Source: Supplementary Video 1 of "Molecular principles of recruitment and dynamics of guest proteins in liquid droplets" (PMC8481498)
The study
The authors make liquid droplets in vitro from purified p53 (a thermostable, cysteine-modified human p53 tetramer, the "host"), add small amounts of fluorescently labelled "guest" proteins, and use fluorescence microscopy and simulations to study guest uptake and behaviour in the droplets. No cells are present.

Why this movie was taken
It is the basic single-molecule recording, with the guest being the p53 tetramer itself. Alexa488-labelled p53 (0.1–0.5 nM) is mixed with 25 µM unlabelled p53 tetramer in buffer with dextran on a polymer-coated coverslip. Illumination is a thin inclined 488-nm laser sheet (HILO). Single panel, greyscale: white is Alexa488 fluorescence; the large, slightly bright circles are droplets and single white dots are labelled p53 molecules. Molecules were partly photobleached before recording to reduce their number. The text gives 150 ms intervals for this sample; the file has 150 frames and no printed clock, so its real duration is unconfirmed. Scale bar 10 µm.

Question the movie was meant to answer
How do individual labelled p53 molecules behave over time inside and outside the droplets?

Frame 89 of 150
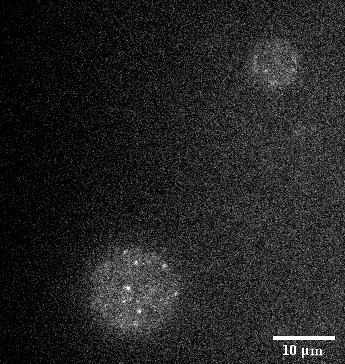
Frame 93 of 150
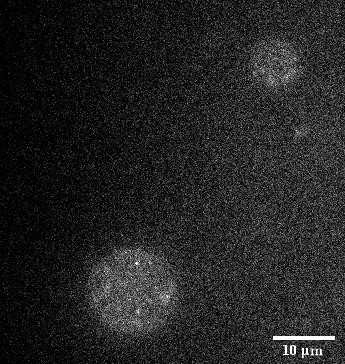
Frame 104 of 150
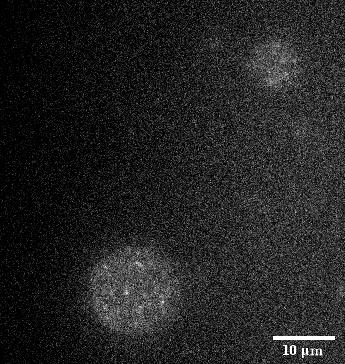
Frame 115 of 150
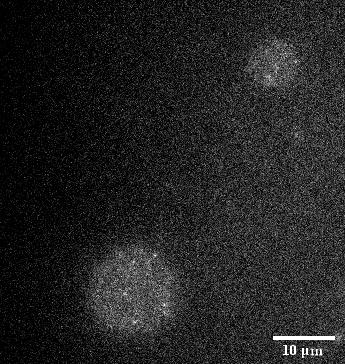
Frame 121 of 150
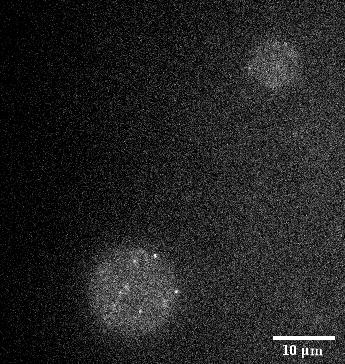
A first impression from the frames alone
One lower interior place is used again and again for about 57 frames, a long-lived site the notes treat as separate events. Seen: a spot lies at almost the same place, within roughly half a micrometre by eye, at frames 89, 93, 94, 111, 120, 121, 124, 137, 141, 143 and 145, with sampled frames in between where it is unclear. The notes record it as unrelated molecules at 88-93 and 143-147. At 150 ms intervals this is about 8.5 s. Inference: it is either one tetramer or small cluster held for many seconds with long dark spells, or a lasting patch of host network (or coverslip) that captures successive tetramers. The summary's recurrence statistic says such sites are uncommon on average, so this one would be an exception beside the top molecule.

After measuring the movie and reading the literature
One p53 spot lingers nine seconds; cause open
A glowing p53 spot appears low in the larger droplet about 87 frames in and is found within half a micrometre or so of one place in most of the remaining frames, more persistently than freely drifting molecules usually manage, but whether it is one slow molecule or several at one place was not settled.

What cannot be tested comes first. One colour, no depth information and noisy brightness mean that one molecule, several molecules and a capturing patch of droplet cannot be told apart with confidence. This is also one place in one droplet of the only microscopy movie.

The observation holds. The place is dark through frame 86, lights up at 87-88, and has a spot in 52 of 63 frames to 149, including all 11 frames the reader named. No gap exceeds three frames, so "used again and again" after long dark spells is wrong; the stay is nearly continuous. Occupancy is 72% in frames 88-145 against an interior mean of 5.5%, second to the known top molecule. Rotating whole tracks never gave so strong a second site in 60 trials. Fixed pattern and copied frames are excluded.

The cause is open. I lean (45%) to one slow labelled tetramer for most of the stay. Brightness is typical. In frames 87-101 and 117-149 separately, it moves at about 0.011 and 0.021 µm2/s, with spreads that free motion would give; the paper's mean is 0.031. Its spread over 20 frames lies within the range of long tracks.

Several measurements go against this. The position jumps 0.84 µm across frames 105-108, never seen in 4000 simulated molecules per diffusion coefficient; without the odd spots at 102-105 the jump still has a chance of only 0.017. So another molecule probably took part there. The whole stay is also tighter than free diffusion at 0.028 µm2/s readily allows: 1.5% of runs when staying in focus is required. In six simulated droplets a place this busy was the top site in 21 of 360 runs and the second in 4 of 360. This reverses the comfort I first took from less well matched simulations. The site was picked because it stood out, which weakens all these odds. A retaining patch (23%), chance succession (20%) and loose glass contact (10%) remain.

A general population of capture sites is not supported: across the droplet, clear excess re-use is limited to about ten frames, where broken tracks explain it, and later excess is weak.

The paper's Fig. 4A appears to use frame 123, arrows this spot as a single molecule and draws traces there, but I found no mention of a long stay. Confined states are known in other condensates. What is left is a single nine-second stay, real and somewhat unusual, of unsettled cause.

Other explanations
(a) Local host-network patch retaining one or several tetramers, about 23%. For: whole-track rotation 0/60; sims and Rg above; MSD flat near 0.23 µm2 from 1.2 s to 3 s and no growth to 7.5 s, though long-lag MSD this low has P 0.08 at D 0.028 and 0.18 at D 0.020. Against: place dark for frames 1-86; droplet-wide re-use is clear only at lags 5-10 frames (18 and 15 against 4.4), where broken links explain it; at 11-20 frames 9 and 5 against 4.5 (P 0.02, 0.45), at 21-40 11 and 16 (P 0.25, 0.04), at 41-80 20 and 17 (P 0.05, 0.11). (b) Chance succession or crossing of two or more molecules, about 20%. For: jump at 105-108. Against: track-rotation result. (c) Loose contact with the glass under the droplet, about 10%: depth unknown; coverslip coated; not rigid, since MSD grows from 0.046 to 0.173 over 1-5 frames in the full series. (d) Fixed pattern, copied frames or chance noise, about 2%. Dim frames: averaged signal is weak (z 1.05, top 3.3% of interior by 5x5 mean) but peak height is ordinary (22% of interior as high), so presence during gaps is not shown.

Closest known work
PMC8481498 (opened): same movie, arrows this spot and draws its traces; no long-dwell or site-reuse analysis found. PMC10264073 (opened), nearest for retention: molecules in condensates switch between confined and mobile states, attributed to a percolated network; differs in PSD/NR2B and FUS-based systems, and weak IDR condensates look simply diffusive there. PMC12047979 (opened): FUS and RNA confined in nanodomains, Alexa488 and HILO, many trajectories; different host. PMC9061845 (opened): FUS droplets, p53 tetramer guest D 0.021, linear MSD. PMC11035652 (not opened): inhomogeneous network fluids. Left as new: only a single roughly 9 s stay of p53 at one place in a p53 droplet.

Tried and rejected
Rejected: fixed pattern, copied frames, chance noise; rigid sticking; dark spells over 3 frames. Not decisive: residual light in dim frames; brightness, too noisy for single-dye steps. Droplet-wide re-use beyond 10 frames: weak and linking-dependent. Pooled long-lag flattening: at 30-40 frames it comes mainly from the top spot; per-track averages without it keep rising, 0.27 at 12 and 0.39 at 20 frames. Dropped from my first version: that free-diffusion simulations routinely reproduce the site (superseded by). A spot at x about 143.5, y 310 in frames 2-19, 5 px away, was not counted as the same place. Not run: two-colour, depth, smaller droplet.

